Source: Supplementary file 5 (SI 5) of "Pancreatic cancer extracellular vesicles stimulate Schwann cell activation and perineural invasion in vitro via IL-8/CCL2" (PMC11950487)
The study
The authors collect extracellular vesicles (EVs) released into serum-free medium by two human cell lines, PANC-1 (pancreatic ductal carcinoma) and hTERT-HPNE (non-cancerous pancreatic duct epithelium), and test what these EVs do to human Schwann-like cells and to invasion in nerve-matrix hydrogels.

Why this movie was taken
It is one of six readings (SI 1-6) from a NanoSight NS300 nanoparticle tracking instrument, used to measure particle size and concentration after isolation by ultracentrifugation, 100-kDa filtration or an ExoQuick Ultra kit. The file has no specific caption or label, so which cell line and isolation method it shows is unknown. No cells are filmed: a diluted EV sample is pushed through the chamber by continuous syringe flow, and bright spots on the dark field are light scattered by particles, not a fluorescent marker. Single greyscale panel. Each reading lasted 30-60 s; no clock or scale bar is visible in the first and last frames.

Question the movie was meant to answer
How many particles pass through the field, how bright are they, and how do they move?

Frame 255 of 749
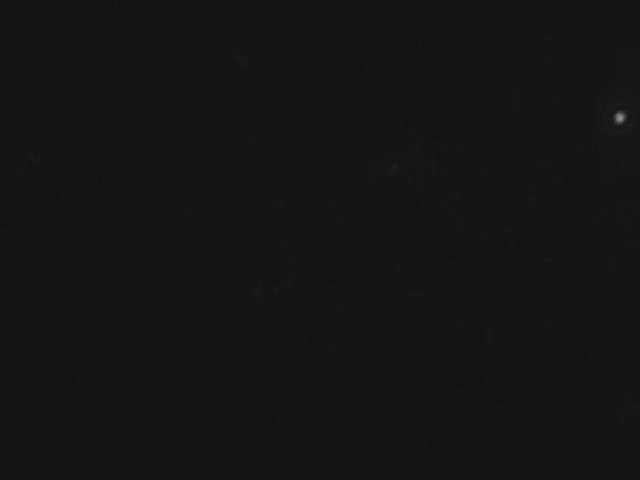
The system is a dilute suspension of particles shed by pancreatic duct cells, either PANC-1 carcinoma or non-cancerous HPNE; the file does not say which. Cells release EVs by budding from the plasma membrane or when multivesicular endosomes fuse with it, each a lipid bilayer enclosing cytosol that can carry protein and RNA to recipients, here Schwann-like cells. Outside the cell, EVs have no motor: water molecules jostle them, so small ones diffuse faster than large ones, while the syringe adds a shared drift. Tracking separates the two and converts diffusion into hydrodynamic size. Scattered light rises roughly with the sixth power of diameter for particles well below the wavelength, so a few large particles can outshine many small vesicles.

At this moment the suspension is very sparse. One particle scatters strongly, with a faint diffraction ring, one weaker point lies nearer the middle, and a few barely visible smudges may be small or out-of-focus particles. The bright one is probably a large vesicle or an aggregate, but a protein clump or lipoprotein would look the same, since scattering does not identify membrane. The near-empty close-up suggests strong dilution or low yield, though the smallest EVs may scatter too weakly to be seen. A single frame cannot show motion.

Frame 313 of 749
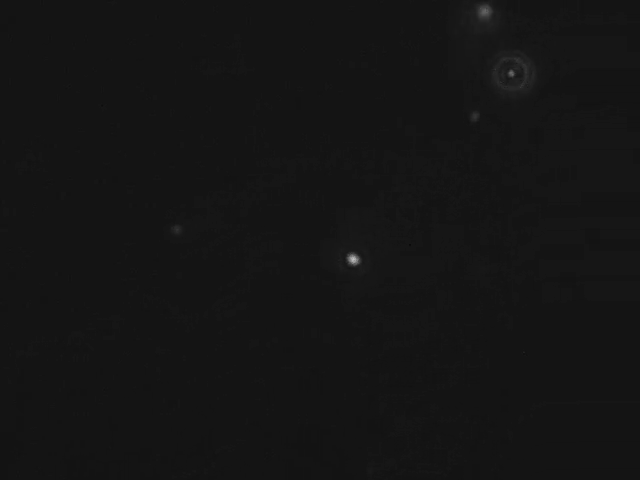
The suspension is being carried through the field by the syringe flow, and diffusion adds a separate irregular path for each particle. The strong scatterer and the weaker one ahead of it both travel away from the side where new particles enter, but their steps vary and they do not keep a fixed spacing, as expected when water molecules jostle each independently. Slower flow near the chamber wall could also contribute to their different net drift.

Three more particles have entered, raising the clear count to five; with no cells here, this is sampling of a sparse suspension, not new EV release. One faint smudge moved with the flow and left, so it was a real particle. The ringed newcomer is probably a strong scatterer out of focus: its ring is diffraction, not a membrane. The small particle beside it changes relative position, which argues against the two being joined in an aggregate.

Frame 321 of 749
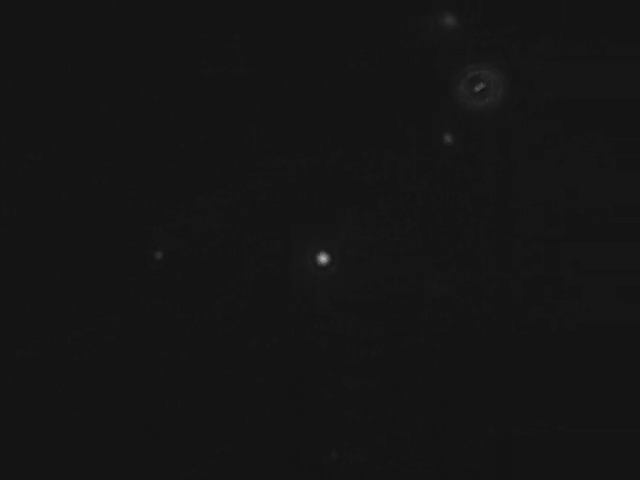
The flow and diffusion are now easier to tell apart. All five clear particles advance with the syringe flow, four by similar amounts, but their sideways steps differ: the strongest scatterer goes almost straight, while the two weaker compact ones veer well to one side. Slower flow near a wall would shorten forward steps without causing this veering, so diffusion is the better explanation. The weak particles wandering more fits a smaller hydrodynamic size, though one short interval cannot establish it. A sixth, very faint particle drifts along the opposite edge and strays the other way, arguing against a uniform sideways current.

Particles also diffuse in depth. The ringed one probably moved further from focus, as its ring broadens and fades, and the particle near the entry edge dims. Neither has necessarily lost material, so momentary brightness is a poor guide to vesicle size. The ringed particle's centre becomes elongated, perhaps through defocus; a rotating two-part aggregate is possible, but splitting is not shown.

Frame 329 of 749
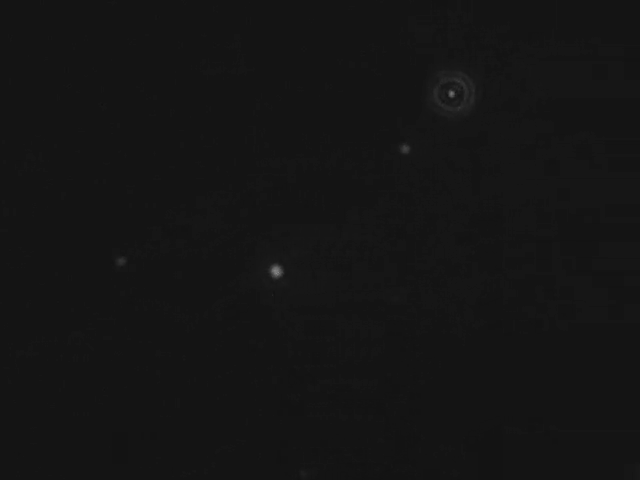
The syringe flow carries the suspension forward while each vesicle-sized particle keeps its own diffusive path. The strongest scatterer advances at an almost even pace, the small particle beside the ringed one goes further early than late, and the leading weak particle pauses early and makes most of its advance late. A pulse in the pump would speed up all of them together, so independent jostling by water is the likelier cause.

All six particles now also shift toward the same side, so a shared sideways drift is present, and my earlier attribution of the veering to diffusion was too strong. Tracking must subtract this drift, or vesicles would seem to diffuse too fast and be sized too small.

The ringed particle's elongated centre becomes one compact point, which fits changing focus, although a rotating aggregate remains possible. Its forward step is the shortest among the particles followed throughout, perhaps from slower flow at another depth. The particle near the entry edge fades away inside the field, probably by leaving focus rather than by breaking up.

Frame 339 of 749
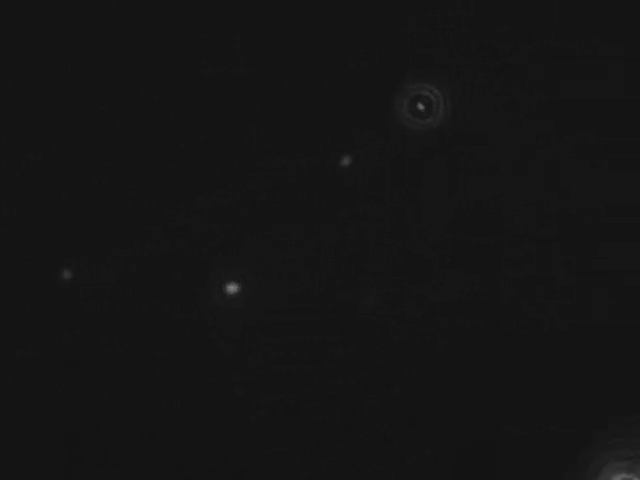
The syringe flow keeps replacing the sampled particles. The faint edge particle leaves along the shared sideways drift, while a very strong scatterer enters at the upstream corner. Its broad rings suggest a large particle out of focus, perhaps an aggregate, but its image is still cut off by the edge, so it cannot be sized reliably.

The four followed particles end with similar sideways shifts, confirming shared drift, yet their routes differ. The strongest compact scatterer moves sideways steadily, whereas each weak particle briefly reverses. Independent jostling by water explains this, and the greater wandering again fits smaller hydrodynamic size, though so few steps are weak evidence. The ringed particle again advances least, which makes slower flow at its depth more plausible.

Its centre turns from compact to elongated again, but the compact particles also look slightly stretched, in different directions. Movement during each exposure is therefore a good alternative to a rotating aggregate.

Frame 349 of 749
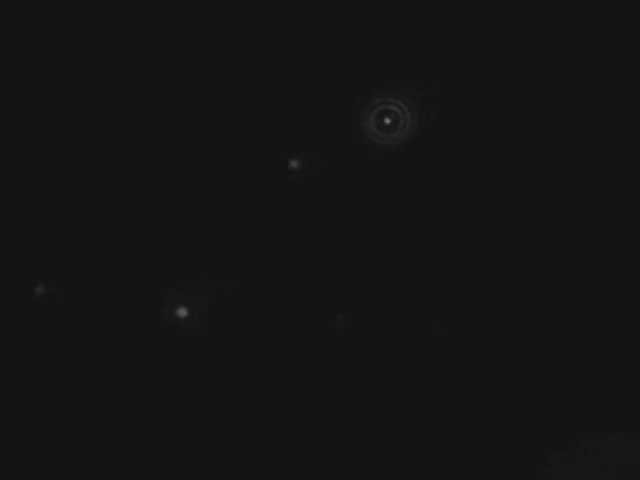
The suspension is moving unevenly, mostly because each particle is jostled on its own. All four followed particles take one short step along the flow at the start, but three then resume an even advance at once, whereas the ringed one pauses longer and makes up ground only at the end. The leading weak particle nearly stops just as the ringed one surges. One shared short step could be a flicker in the syringe flow or frame timing, but since the steps then fall out of time, coincidence between diffusing particles is as likely. The ringed particle is no longer the slowest: the leading weak particle advances least, weakening the depth explanation. The weak particle nearest the ringed one barely shifts sideways overall while the others keep drifting, again pointing to independent jostling.

The very strong scatterer only grazed the corner and slips out, leaving a faint glow at the edge, so a size and count here would miss it. The leading particle dims, probably drifting out of focus.

The ringed particle's centre still switches between elongated and compact while the compact particles stay nearly round. That weakens motion blur as the cause and makes a tumbling, non-spherical aggregate more plausible, though defocus remains possible.

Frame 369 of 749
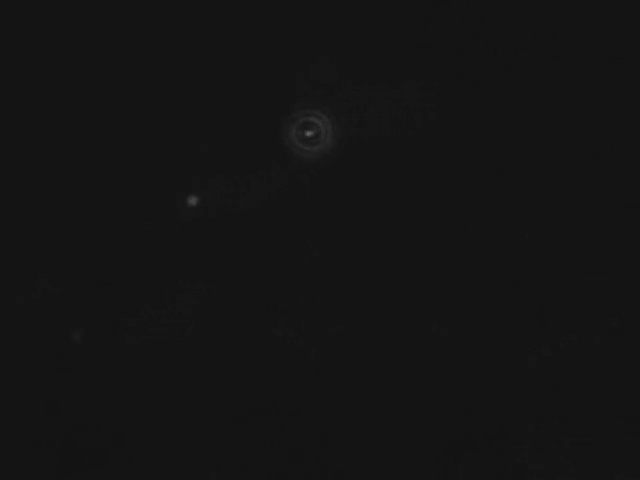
The suspension keeps thinning within the sampled depth, and the strongest compact scatterer shows how fast a particle can drop out of detection. It loses most of its signal early, almost abruptly, yet a faint spot continues along its path with the flow, so the particle is still there. It probably left the focal depth or the brightest part of the laser. A ruptured vesicle would also scatter less, but the leading weak particle vanishes at about the same time, which favours a local optical cause. Neither loss is evidence of membrane damage.

The ringed particle again advances least, reviving slower flow at its depth. The nearby weak particle pulls ahead and veers further sideways, with a small early reversal, as independent diffusion would produce. The ringed particle's centre elongates again only at the end, while its faster-moving neighbour stays round, so tumbling remains possible and motion blur less likely.

One very faint particle enters upstream; it could be a small EV or an out-of-focus particle, and automated counting might miss it.

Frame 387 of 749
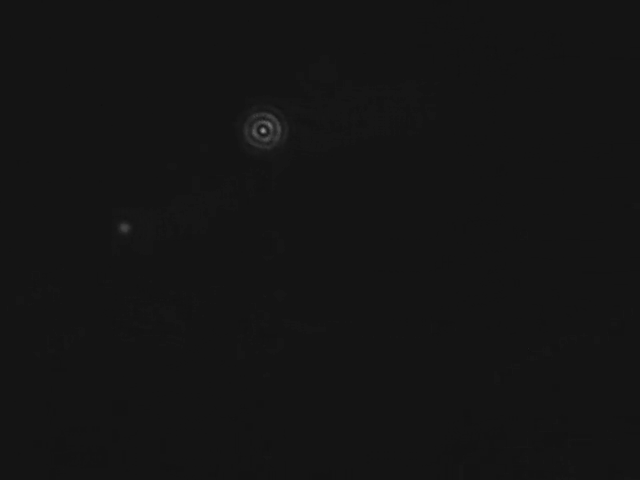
The ringed particle is probably moving toward focus as the flow carries it along: its diffraction rings tighten and sharpen, and its signal strengthens without any sign of added material. Its centre is compact for most of the interval, but late on the centre and rings distort together for a moment and then recover, while the particle is hardly advancing. Exposure blur explains that lapse poorly, so a tumbling, non-spherical aggregate stays possible beside a passing optical or compression effect.

Both clear particles advance faster in the second half, the weak one much more so. With only two tracks, a shared change in syringe flow cannot be told from independent jostling. Their sideways paths diverge: the weak particle veers sharply at first and ends well to that side, whereas the ringed one follows briefly, then drifts back to almost no net shift. The shared sideways drift is therefore weaker or less uniform than I thought, with diffusion adding to each path. The ringed particle still lags although it is nearing focus.

The dimmed former strongest scatterer fades from view near the exit side, leaving two clear particles, too few for a reliable size distribution.

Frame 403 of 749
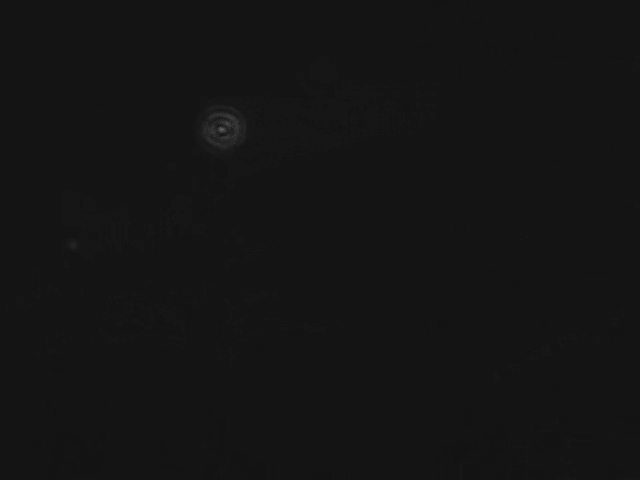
The two remaining particles again show flow and diffusion adding differently to each path. Both move briskly early on, but then separate: the weak particle nearly stops advancing and slips sideways, while the ringed one pauses and then resumes its advance. Trading places for so few frames is what independent jostling by water produces. Over its whole track so far, however, the ringed particle has advanced about a fifth more slowly than the weak one, so slower fluid at its depth remains plausible.

The weak particle loses most of its signal abruptly late in the interval yet remains traceable, so it has probably left good focus or illumination. Rupture cannot be excluded, but nothing specifically supports it. The ringed particle also dims without its rings tightening, so its approach to focus has not continued. Its centre and rings smear briefly early, during a large step, and again at the end, along the flow. Exposure blur could explain these two lapses, although the earlier one came while it was hardly moving, so tumbling stays possible.

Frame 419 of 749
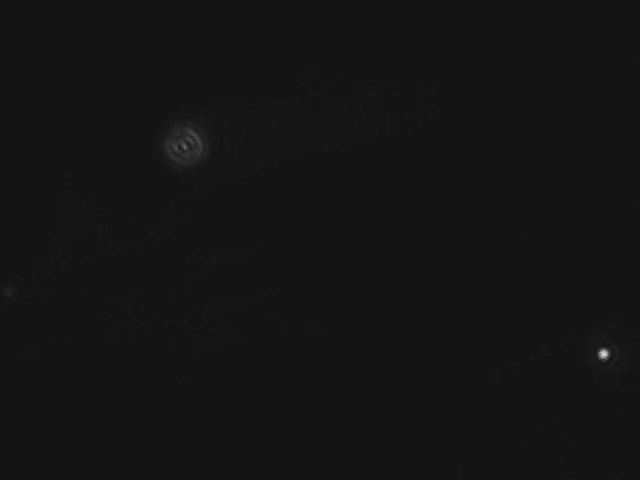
The syringe flow delivers a new strong scatterer, near focus with a faint ring, and carries the weak particle almost to the exit edge. The ringed particle pauses midway, slipping back slightly, and then advances again. The newcomer also takes one short step there but moves on while the ringed one is still paused, so independent jostling explains this better than a pause in the pump. The weak particle makes a brief sideways reversal, then veers well ahead of the ringed one.

The weak particle drops out of view and then partly reappears, which favours changing focus or illumination over rupture, since a burst vesicle should not recover its scattering.

The newcomer flickers: its total scattered light falls to about a quarter within two frames and recovers almost fully a few frames later, while the ringed particle shows no such swing. Movement within the exposure would spread its light without removing it, and rupture could not be undone, so a non-spherical particle or aggregate tumbling in the beam is the likelier cause. The ringed particle smears at the end, when the newcomer is round, so a shake of the whole chamber is unlikely.

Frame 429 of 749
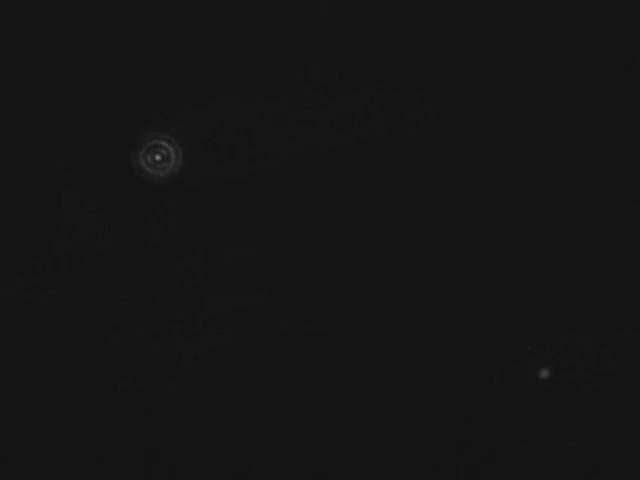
The syringe flow carries the weak particle out and leaves two in view, and their drift now differs strongly. The newcomer advances steadily, about twice as far overall as the ringed particle, which starts at a similar pace, slows, stalls and then moves again. The newcomer does not slow during that stall, so a pause in the flow is unlikely; the ringed particle's lag needs its own diffusion or slower fluid at its depth. Its brief sideways reversal at the start, absent in the newcomer, favours at least some independent jostling.

The newcomer loses much of its signal within a few frames, recovers by more than half, then fades again while staying round. This continues the flicker seen as it entered, and the ringed particle does not share it. Blur would stretch the image and drifting from focus would broaden it, so a tumbling, non-spherical particle remains the likelier reading; rupture is not shown.

The ringed particle's centre and rings end sharp even as it speeds up, weakening exposure blur as the cause of its smearing. Tumbling or changing focus remain possible.

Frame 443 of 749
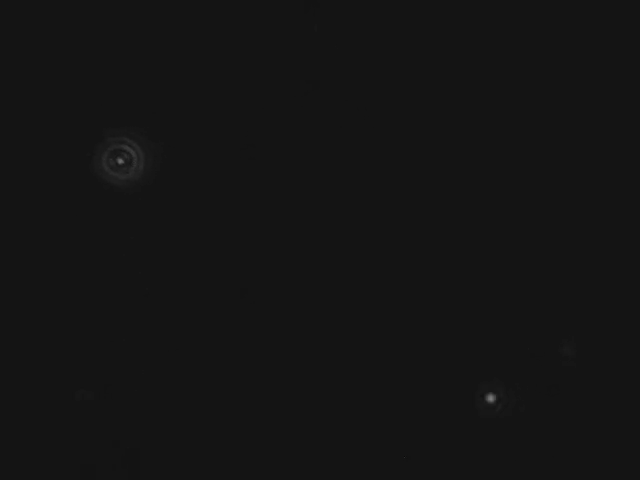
The strong scatterer near the entry side is intact: it regains its signal, nearly vanishes, flares about eightfold and then settles back. A burst vesicle should not recover like this. The flare comes within two frames without the image tightening, and the ringed particle holds its brightness, so a slow drift through focus or a laser dip fits poorly. A non-spherical particle or aggregate that scatters more strongly in some orientations, turning as water jostles it, is the likeliest cause, although uneven illumination at its depth cannot be excluded.

Both clear particles take one short step early, which on its own does not show a pause in the flow. The strong scatterer then surges forward and veers sideways, while the ringed one advances more modestly and covers only about 60% of the distance. Jostling accounts for the uneven steps, but the ringed particle's continuing lag keeps slower fluid at its depth plausible.

The ringed particle's rings broaden and fade, probably as it drifts from focus. Two barely detectable smudges, one behind the strong scatterer and one downstream, may be small EVs or particles out of focus.

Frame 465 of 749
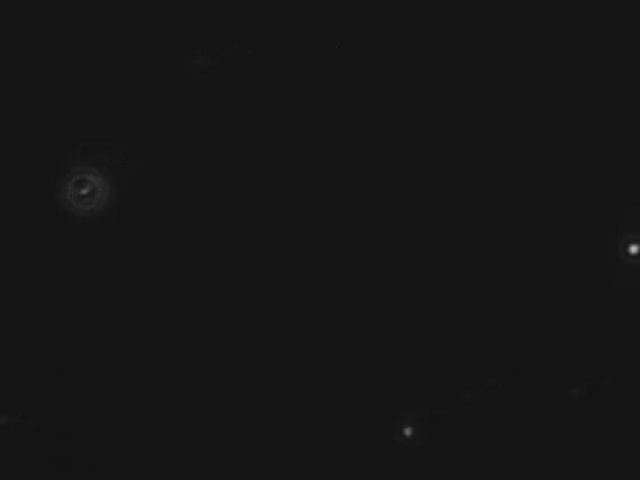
The suspension carries more particles than the clear spots suggest. The faint downstream smudge, another appearing along the edge nearest the ringed particle, and one entering behind the strong scatterer all move with the syringe flow, so they are real: small EVs, debris or out-of-focus particles that a detection threshold could miss. A new strong scatterer also enters at the very end.

The ringed particle advances less than half as far as the strong scatterer, while the downstream and edge smudges nearly match the latter. Slower flow at its depth is therefore better supported, although its own diffusion could still contribute. Both clear particles shift sideways by similar totals through different steps, as shared drift plus independent jostling would produce.

The strong scatterer keeps flickering, dipping to less than half its light and flaring back within two frames before settling at a lower level. Neither blur nor a gradual change of focus should act so fast, so tumbling of a non-spherical particle fits better. The ringed particle's centre stretches twice, once roughly along its motion at the end, so exposure blur and tumbling both stay possible for it.

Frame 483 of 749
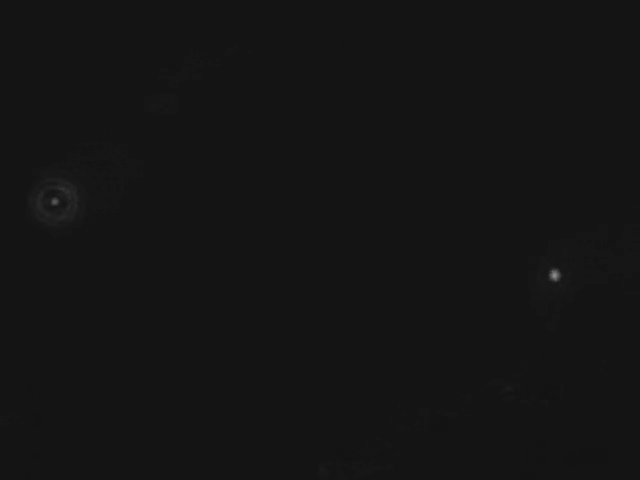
The syringe flow is sampling the suspension unevenly. The strong particle nearest the exit takes a short step midway and then quickens, whereas the newcomer upstream moves fastest early and eases later. A pulse in the pump would move both together, so independent jostling explains the uneven steps. The ringed particle slips back briefly and surges later. It advances less than half as far as the newcomer, but the fading smudge along its edge is now almost as slow while veering strongly sideways. Slower fluid in that region is therefore plausible, with diffusion adding to each path.

Both compact strong particles flicker. The exiting one dims sharply, recovers and then fades toward the edge, and the newcomer dims, flares and dims again, each within a few frames. The newcomer's first dimming comes during a slow step, so blur is not needed, and recovery excludes rupture; tumbling of a non-spherical particle is the likelier cause.

The ringed particle's centre stretches in different directions during small steps but stays compact while moving fastest, so tumbling or defocus fits better than exposure blur. Only two clear particles remain, so the sample is still very sparse.

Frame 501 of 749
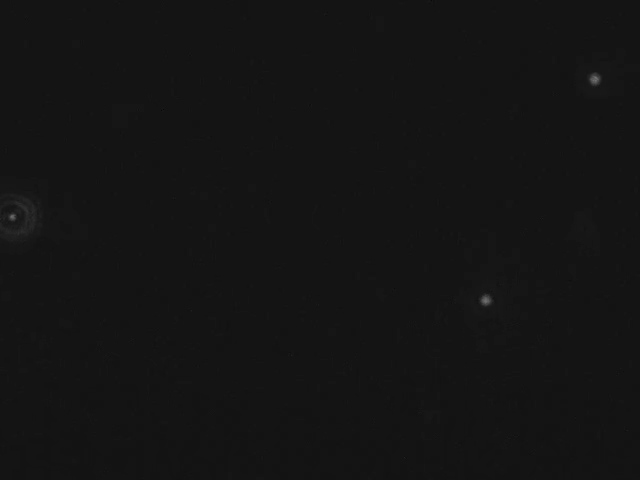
The syringe flow and independent jostling again both shape the tracks. The strong particle almost stalls midway while the ringed one makes one of its largest advances and a strong newcomer at the upstream corner also moves on. The newcomer then nearly stalls as the strong one resumes. Such alternation fits diffusion better than a shared pause. At the end these two advance by similar, only slightly larger than usual steps. The ringed particle covers little more than half of the strong one's advance, so slower fluid near it remains plausible.

The strong particle flickers, dimming to a fifth of its light and recovering within four frames before the newcomer has even entered. Later both dim in the same frame, but the strong one recovers first and the newcomer only afterwards, so this looks more like two flickering particles coinciding than one shared cause. The ringed particle stays bright, arguing against a whole-field laser dip, and neither has burst. Tumbling of non-spherical particles is the simplest reading; compression may exaggerate the dips, as the background is refreshed at the end.

One particle brightens briefly while leaving at the side edge, so three clear ones remain.

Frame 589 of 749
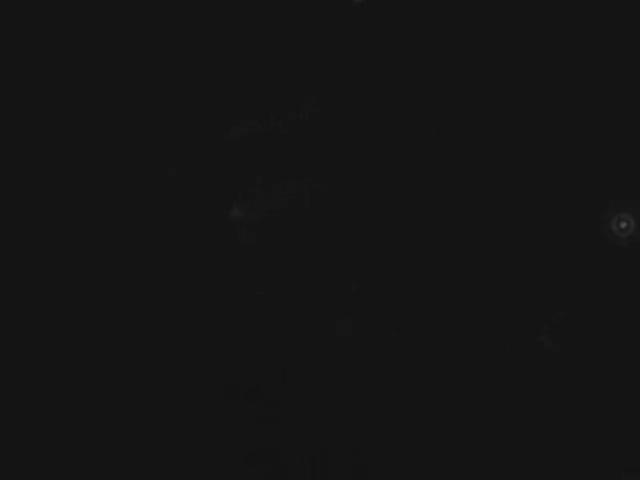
Over this longer stretch the syringe flow dominates, and independent jostling mostly averages out, because drift grows in proportion to time whereas diffusive displacement grows only with its square root. While both are clear, the two compact strong scatterers advance by totals within about 15% of each other and shift sideways almost equally. Later changes in their speed are no larger than diffusion would give. Both keep flickering severalfold within a few frames, and largely out of step, which fits two tumbling, non-spherical particles better than a change in the laser.

The ringed particle has left at the exit edge. A faint particle entering at the side outpaces both strong ones by about half and then dims; so large a lead is hard to reach by diffusion and suggests faster fluid at its depth.

By the end both strong scatterers have lost their clear signal. The entry-side one can still be followed as a weak spot, so it did not burst; another weak spot lies roughly where the faint entrant should have drifted. A new, tightly ringed particle has entered upstream, probably slightly out of focus. As the only clear particle left, it shows how few vesicle-sized scatterers each volume contains.

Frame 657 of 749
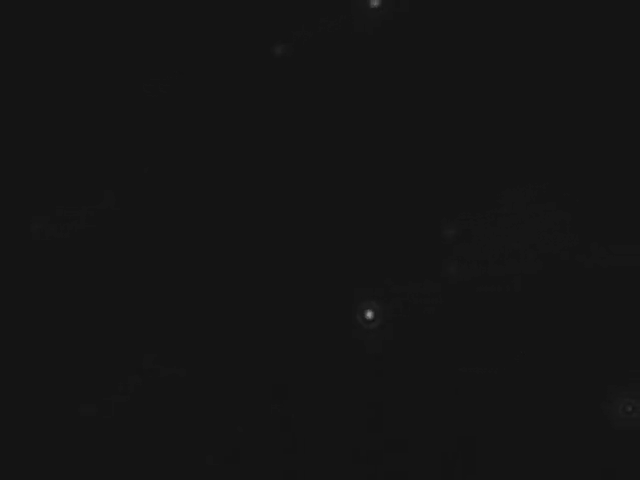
The syringe flow refills the field, and the particles now differ in speed persistently. A strong scatterer enters upstream behind a fainter one and draws level with it, while the ringed particle advances least. From their first shared view to the end, the strong one covers about 40% more ground than the ringed one, and the order of speeds is the same early and late. Diffusion should partly average out over such a stretch, so faster and slower fluid at different depths is plausible, although three tracks cannot prove it. All three shift toward the same side, which supports shared drift.

The ringed particle flickers most strongly of all: it flares about five to ten times brighter than its resting level at least six times, often for a single frame, while its tight ring keeps its size and neighbouring particles stay steady. It is therefore intact, and neither a drift through focus nor a whole-field laser change explains it; a tumbling, flat or irregular particle or aggregate is the likeliest cause. The strong one fades almost to invisibility; rupture is not shown. Other particles enter along the side and upstream edges, one clearly bright, so sampling varies widely from moment to moment.

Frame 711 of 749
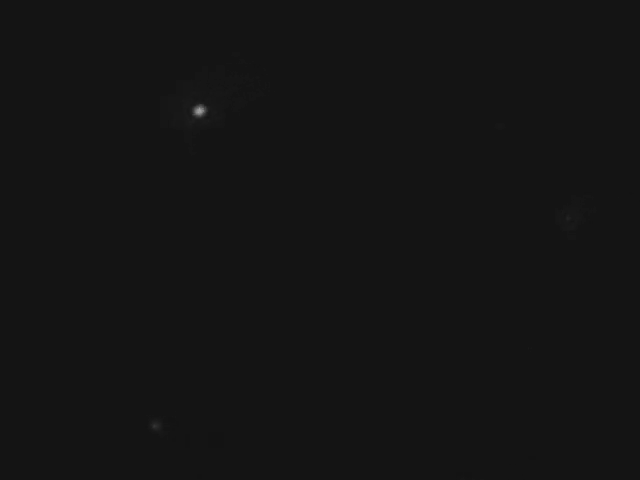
The suspension thins again as the syringe flow clears the field, leaving one strong scatterer at this moment. This is the particle that was at the upper side edge, now carried well inside; it stays round but flickers severalfold, from faint to saturating and back.

The faint downstream spot is the former ringed particle, still intact: it can be followed without a break and keeps flaring, once to saturation, before dropping back each time. So fast a change, without a lasting change of ring or width, points to tumbling of non-spherical particles rather than to loss of focus. The two often alternate, one dimming as the other flares, which tumbling alone should not arrange; chance or an unsteady beam lighting different depths are possible reasons.

The downstream particle covers about a quarter more ground overall, although the strong one moves well ahead of it and of a faint ringed newcomer toward the end. A flow surge should have quickened all three, so diffusion or different fluid speeds at their depths are likelier. All continue toward the same side, supporting shared drift. A second ringed particle crosses the entry corner and leaves. Rupture is not shown.

